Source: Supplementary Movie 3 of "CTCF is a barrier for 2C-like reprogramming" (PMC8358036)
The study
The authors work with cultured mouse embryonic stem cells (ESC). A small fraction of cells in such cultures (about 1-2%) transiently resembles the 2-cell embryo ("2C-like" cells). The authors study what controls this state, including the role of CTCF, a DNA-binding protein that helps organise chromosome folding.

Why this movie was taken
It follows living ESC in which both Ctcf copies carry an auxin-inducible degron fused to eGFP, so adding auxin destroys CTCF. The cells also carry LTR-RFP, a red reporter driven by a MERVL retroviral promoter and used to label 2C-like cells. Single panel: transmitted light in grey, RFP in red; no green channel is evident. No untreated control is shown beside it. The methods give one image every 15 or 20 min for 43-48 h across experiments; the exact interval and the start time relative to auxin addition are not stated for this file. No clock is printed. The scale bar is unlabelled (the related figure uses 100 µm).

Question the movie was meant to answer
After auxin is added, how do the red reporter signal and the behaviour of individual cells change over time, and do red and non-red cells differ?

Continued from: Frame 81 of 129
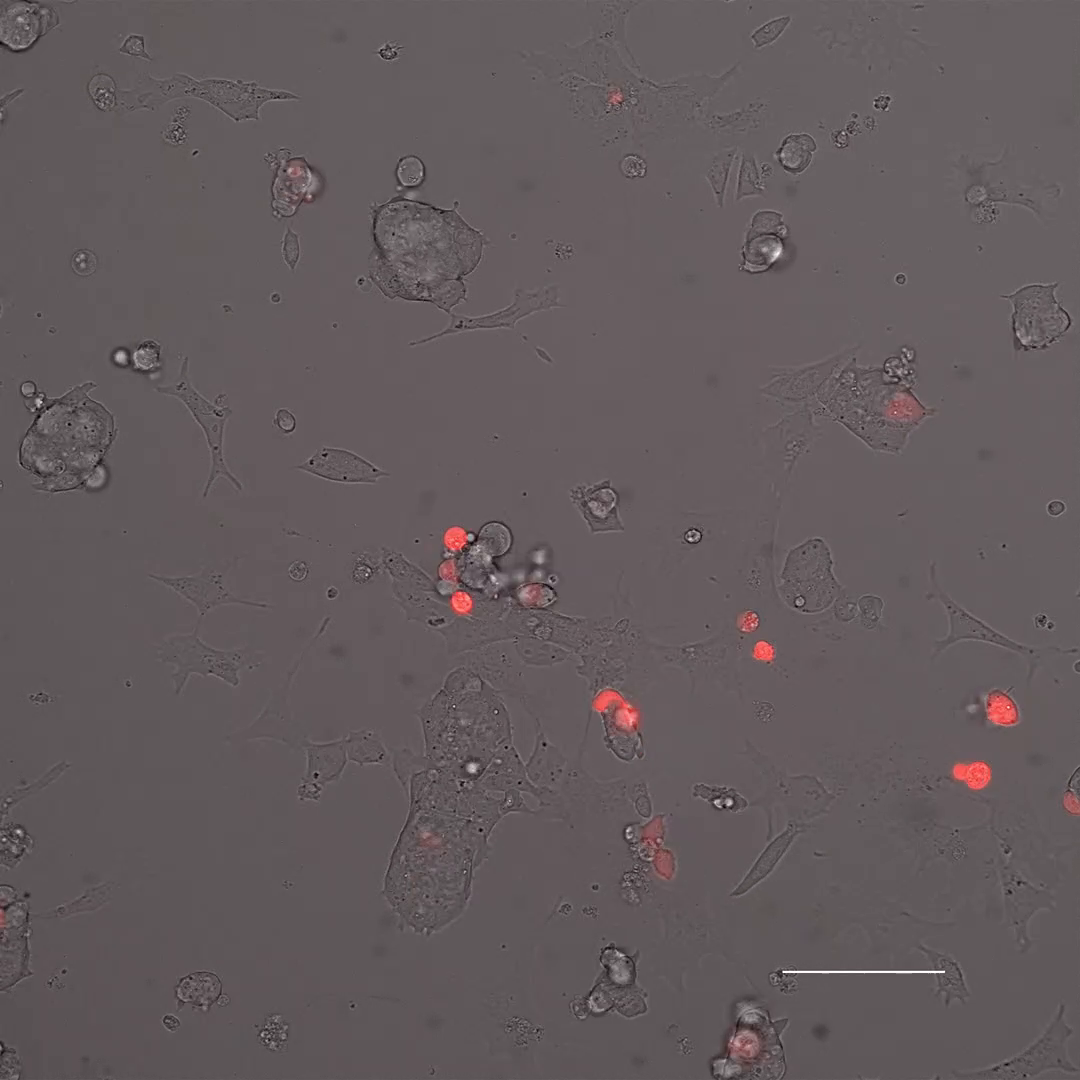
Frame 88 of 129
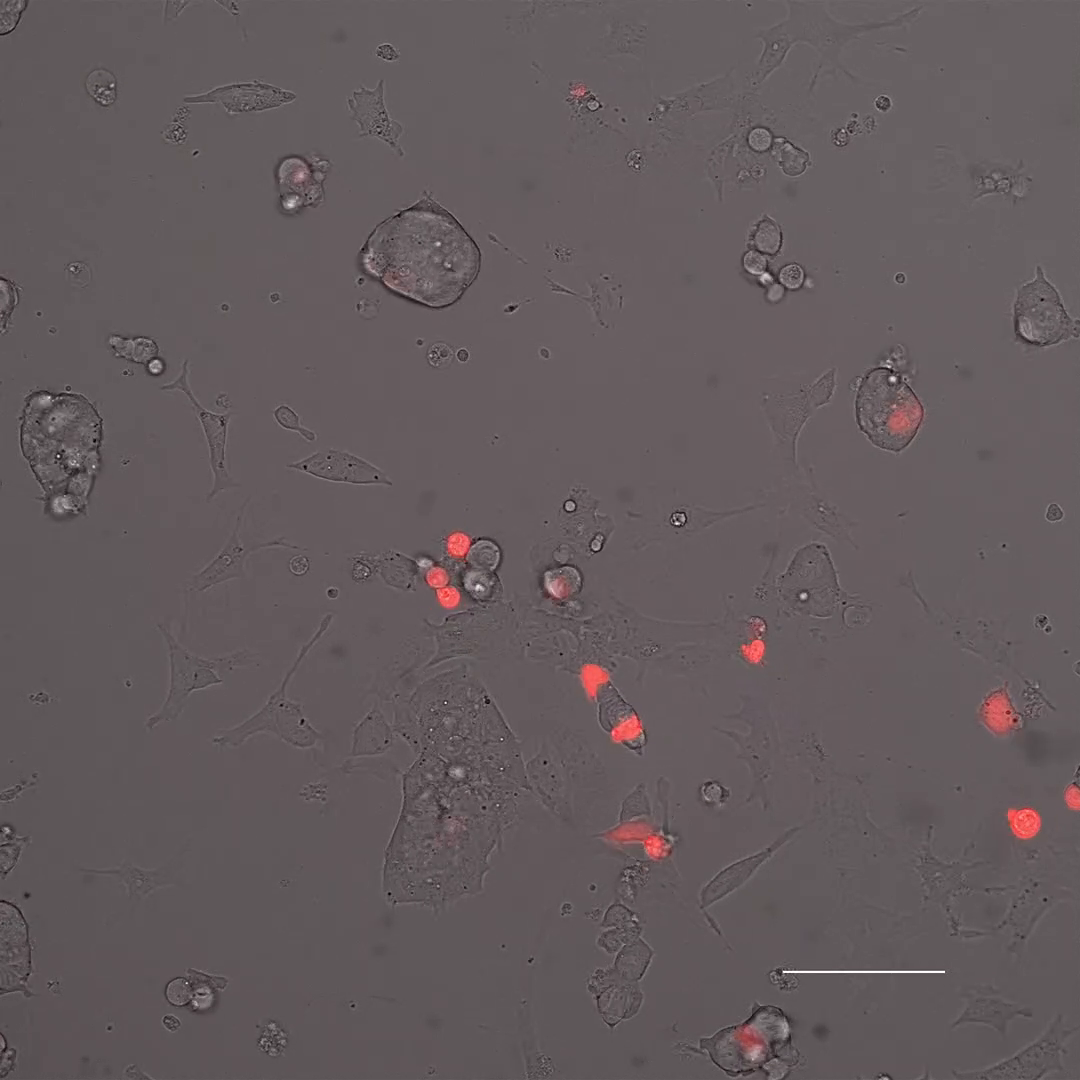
Reporter-positive cells still remodel their cortex, so carrying RFP does not commit them to immediate death. The remaining bright body of the compact pair pushes out a broad bulge on one side, without clear dimming or full re-spreading, which could be a bleb or an attempt to re-attach. The drifting sphere mostly withdraws its lobe without dividing, supporting a bleb, and keeps its total RFP, so its membrane is still closed.

The bright group resolves into two positive cells joined by an RFP-negative one, so their reporter states differ despite contact. Just below, one positive cell elongates while its partner abruptly becomes compact and bright beside granular debris; contraction and early apoptosis are both possible. The granular body nearby loses most of its remaining RFP, consistent with late death.

In the central cluster, a dim third cell brightens as it rounds into a sphere, so concentration may contribute. The right-hand colony compacts into a dome without losing its RFP patch. A large, mostly negative colony also smooths, probably through cadherin adhesion and actomyosin tension, so compaction is not specific to reporter-positive cells.

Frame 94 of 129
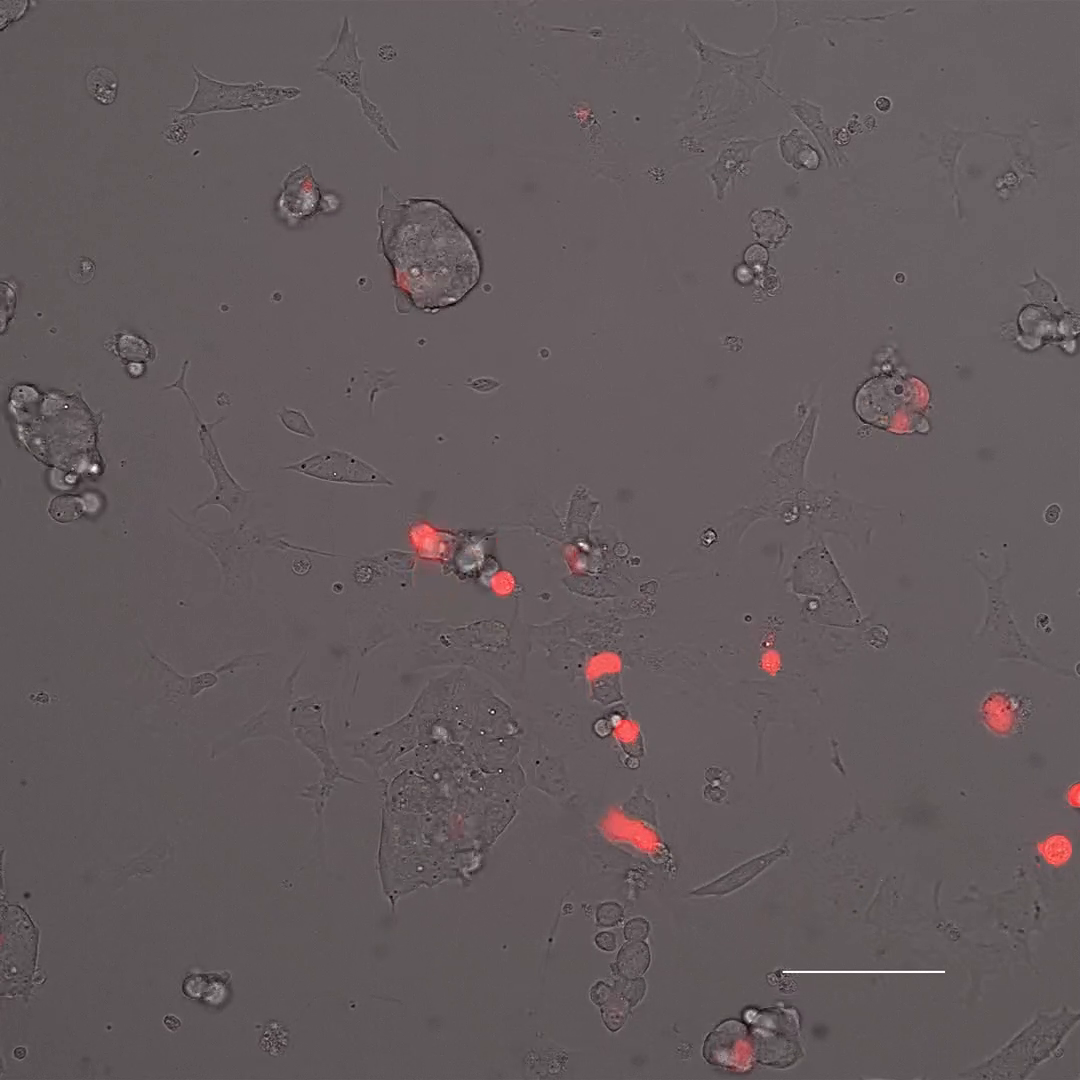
Reporter-positive cells continue to gain RFP and change contacts, but most stay compact. In the central cluster, two positive spheres stay round for about an hour, then abruptly appear as one broad bright mass; they probably overlap or press together, and no fusion is proven. The third sphere stays round and shifts around its RFP-negative neighbours. The remaining body of the compact pair withdraws its bulge and becomes oval, so that bulge was not lasting re-spreading.

In the pair below the bright group, the dim elongated cell brightens and becomes continuous with its compact partner, forming a smooth body with granular debris at the tip. Their total RFP rises by more than half while the positive area hardly changes, which favours new MERVL-driven synthesis over concentration.

The large mostly negative dome gains an RFP patch at its margin, and the right-hand colony's patch becomes two bulging areas. MERVL activation, division or cell rearrangement could each contribute.

At the far right edge, an RFP-negative colony breaks into rounded bodies, so loss of cohesion is not restricted to positive cells.

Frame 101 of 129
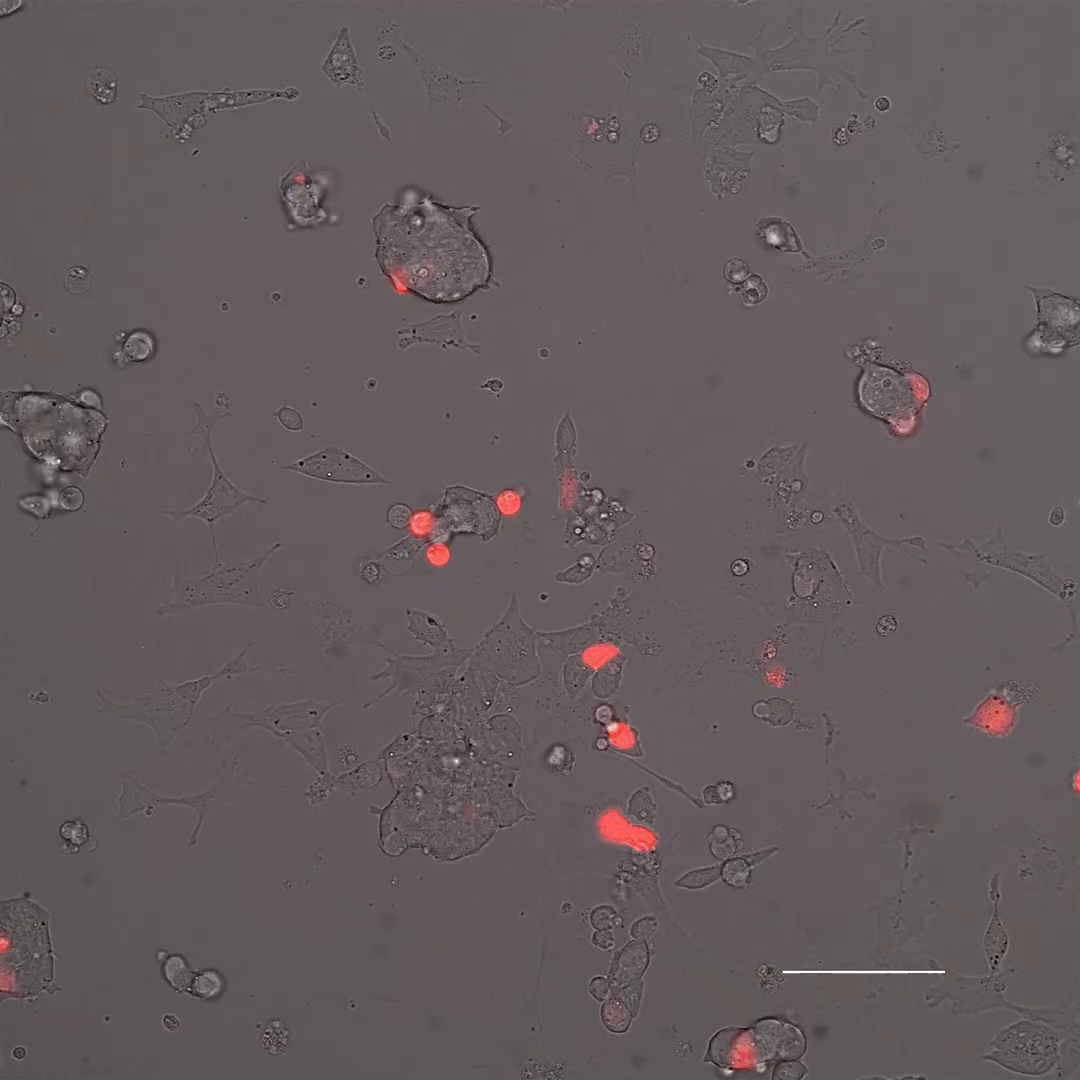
Reporter-positive cells continue to diverge between survival and death. In the central cluster, the bright mass separates within one or two frames and resolves into three spheres around an RFP-negative core; one briefly lies out of focus, so it had lifted. The merging was therefore overlap or close contact, not fusion, and these cells stay round while retaining RFP.

The remaining bright body of the compact pair is probably dying as its partner did: it dims and turns granular over about an hour, consistent with a leaking membrane. The sphere that had detached from the spread colony, whose total RFP had stayed constant for hours, vanishes within one interval from a settled position inside the field, through lysis or being swept away. Near the right edge, the vacuolated cell spreads into a polygon and keeps its RFP. Beside granular remains, a weakly positive cell elongates and moves away, so it is still motile.

An RFP-negative round cell beside a spindle-shaped one gives way to two smaller bodies in under an hour, possibly by division. The large dome's marginal RFP patch brightens severalfold but stays local.

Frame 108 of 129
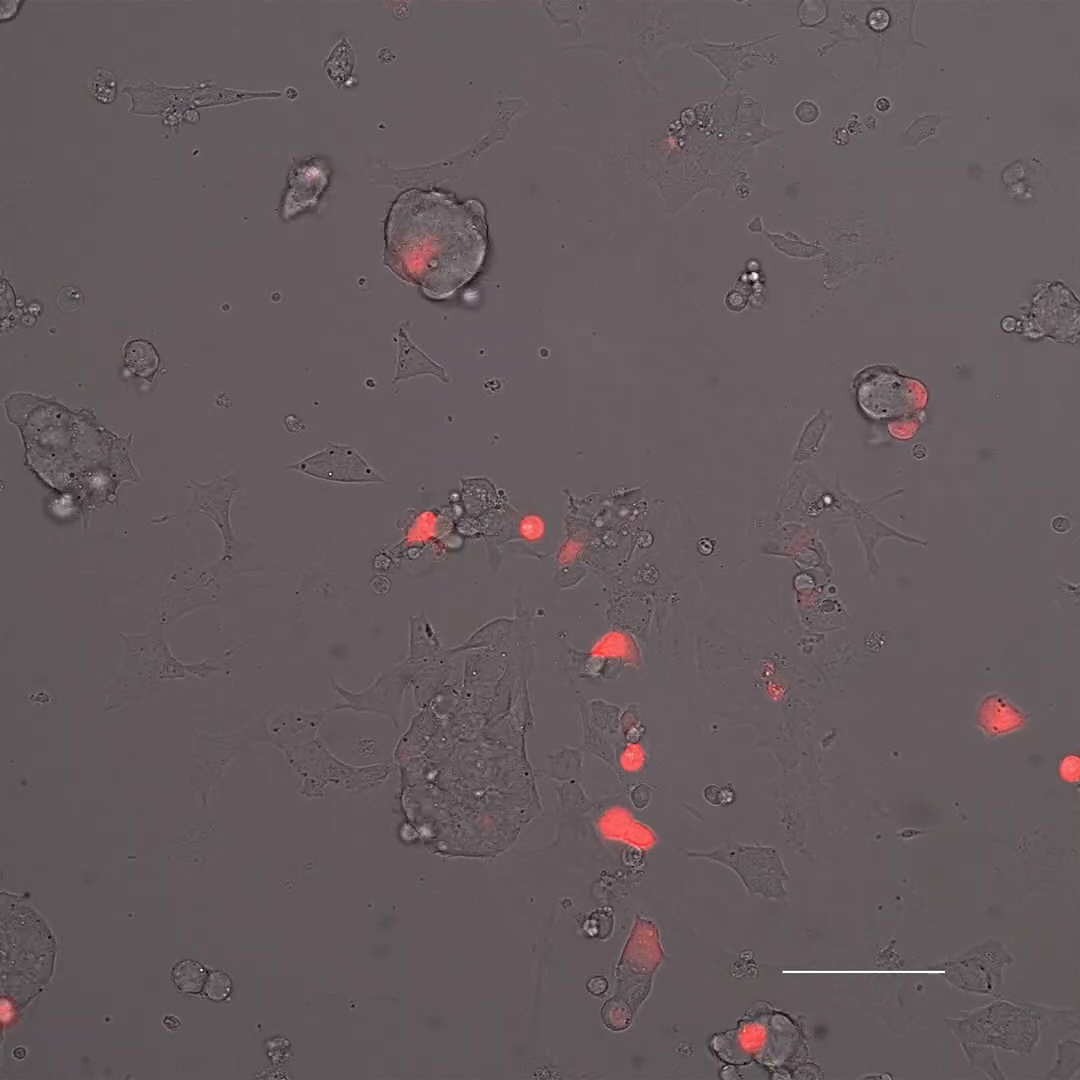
MERVL is probably switching on in further cells while older positive cells still die. In the small chain of cells near the bottom, one cell gains RFP steadily over about 2 h while it enlarges and stays elongated; contraction cannot explain that, so new reporter synthesis is likely. Weak RFP also appears in spread cells to the right of the central group. One of these rounded into what looked like two bodies and re-spread first, possibly by division. In the cluster at the lower edge, the signal sharpens as the positive cell rounds, but its total also rises by about a third, so concentration is not the whole explanation. In the large dome, the marginal patch spreads inward, roughly doubling in area, through activation in neighbouring cells, division or rearrangement.

In the central cluster, the lower of the three positive spheres loses most of its RFP within one interval and leaves a dim granular body, consistent with late apoptosis and membrane rupture. The RFP-negative core beside it then breaks into rounded bodies, so death or loss of cohesion spans both states. Elsewhere, a rounded RFP-negative cell re-spreads into a polygon.

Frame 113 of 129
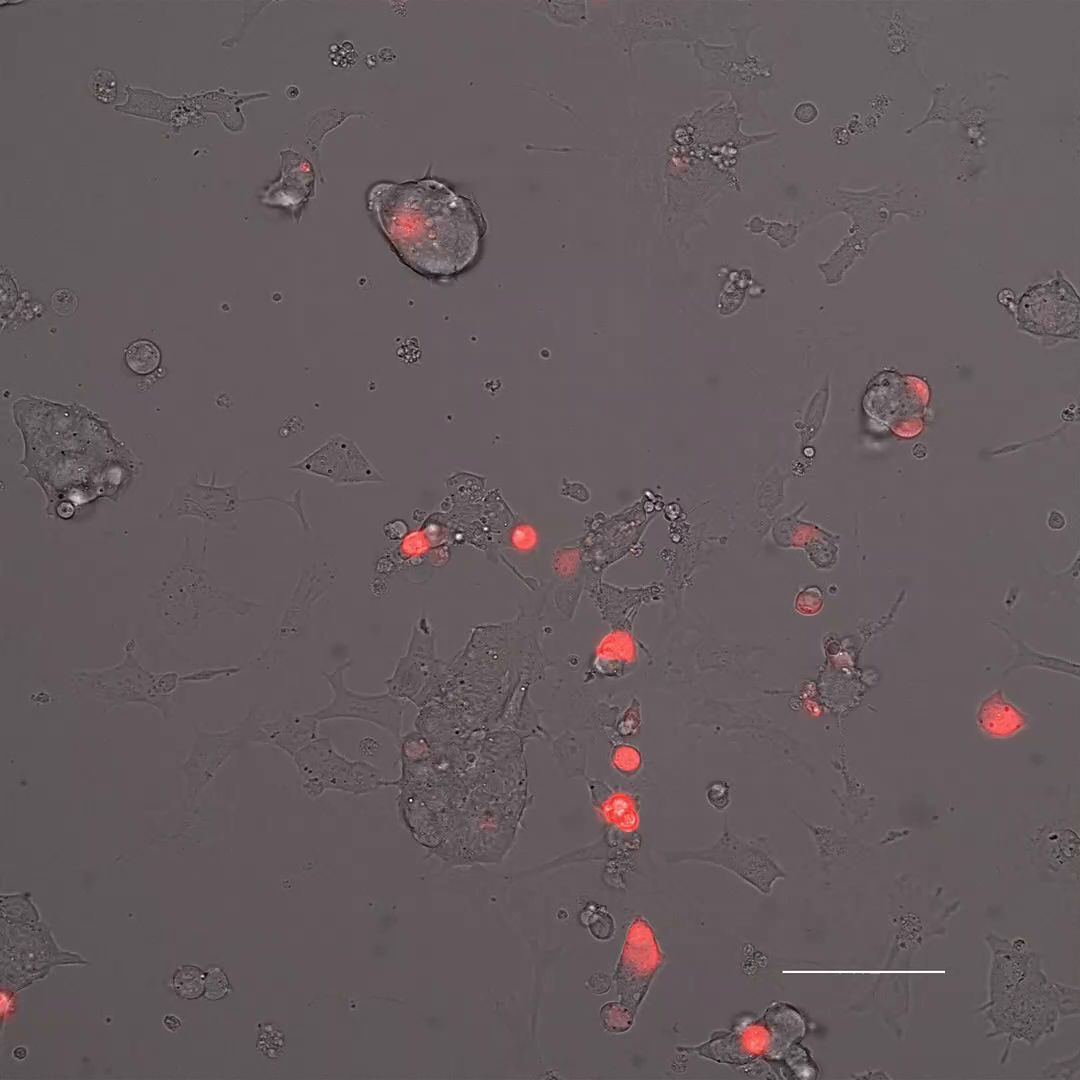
Reporter-positive cells continue to diverge. The smooth, elongated pair below the bright group draws into one compact mass, then becomes lobed and vesiculated within about 20-40 min. This suggests apoptotic blebbing, but most RFP remains, so at least some membrane is probably intact. In the lower chain, the elongated cell keeps brightening while attached, its total RFP rising more than twofold without shrinking, which further supports MERVL activation.

Reporter-negative cells die as well: the spread triangular cell below the dome collapses into small spheres within roughly 30-60 min, and a granular cell near the top fragments similarly. Yet the negative core of the central cluster, which broke into rounded bodies, partly flattens and spreads again, so some of its cells were alive.

On the right, one weakly positive cell becomes a separate sphere. Close to older RFP-bearing granular remains, a previously negative rounded cell with a large vacuole turns weakly positive. Uptake of debris is possible, but its RFP is diffuse rather than confined to particles, which fits early activation better.

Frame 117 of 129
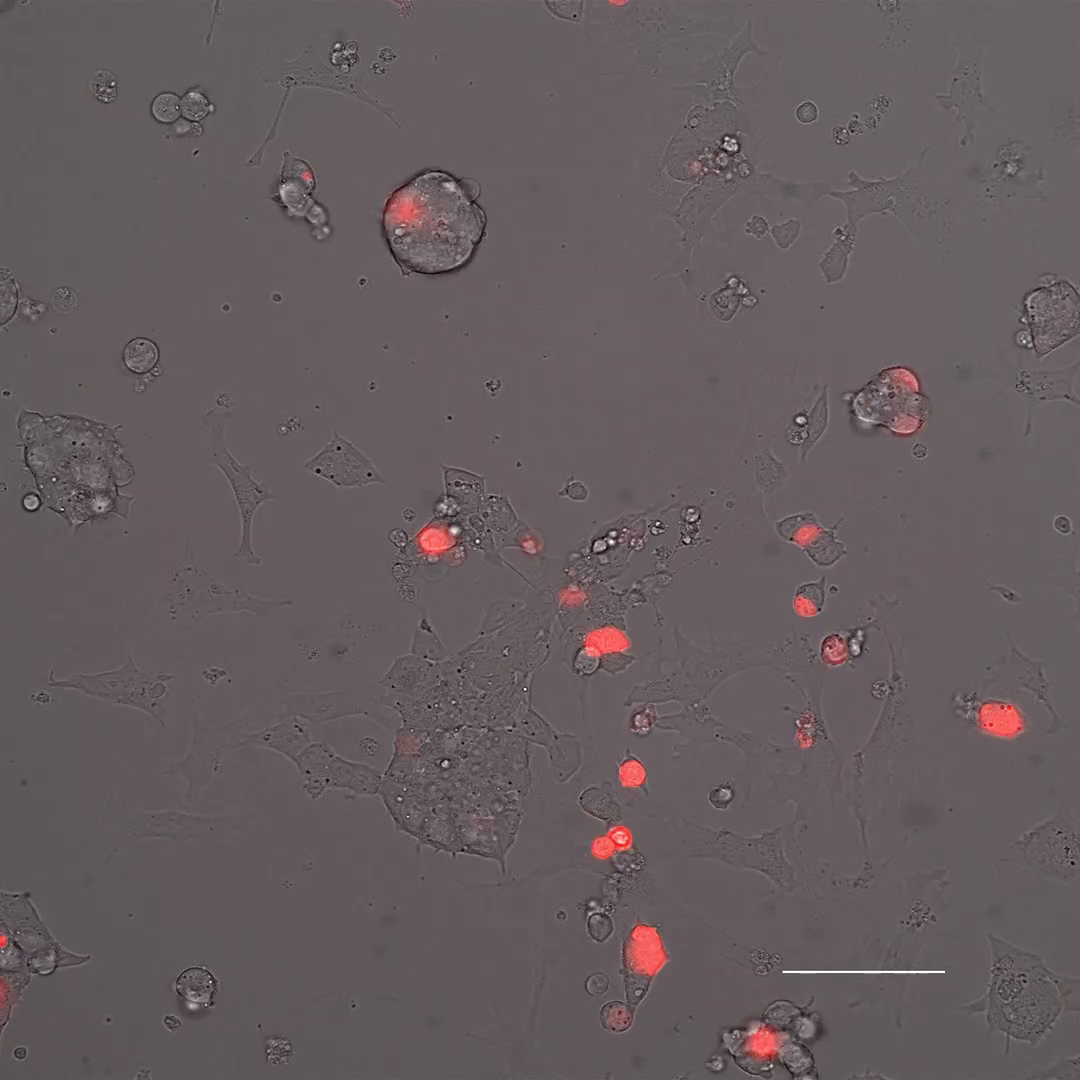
Another reporter-positive cell probably dies by abrupt membrane failure. The sphere right of the central cluster stays smooth and bright, then loses about four-fifths of its RFP within one frame interval, leaving a small dim body, as its lower companion did earlier; protein turnover would be too slow. The blebbing compact mass instead resolves into two small round bodies that stay bright, so their membranes probably remain closed; they may be apoptotic bodies or the original pair separating. Just above them, a positive sphere becomes angular with short protrusions, consistent with renewed adhesion.

On the right, the vacuolated cell becomes clearly positive: its total RFP more than doubles within an hour as its positive area enlarges, while the granular remains move away as a separate body. New MERVL-driven synthesis therefore explains the gain better than contraction or uptake of debris. A sphere just above it brightens too.

Among negative cells, an elongated one near the top becomes two round bodies within one interval, by division or by retraction and break-up. The large dome smooths toward a sphere, and its RFP patch stays localized as it compacts.

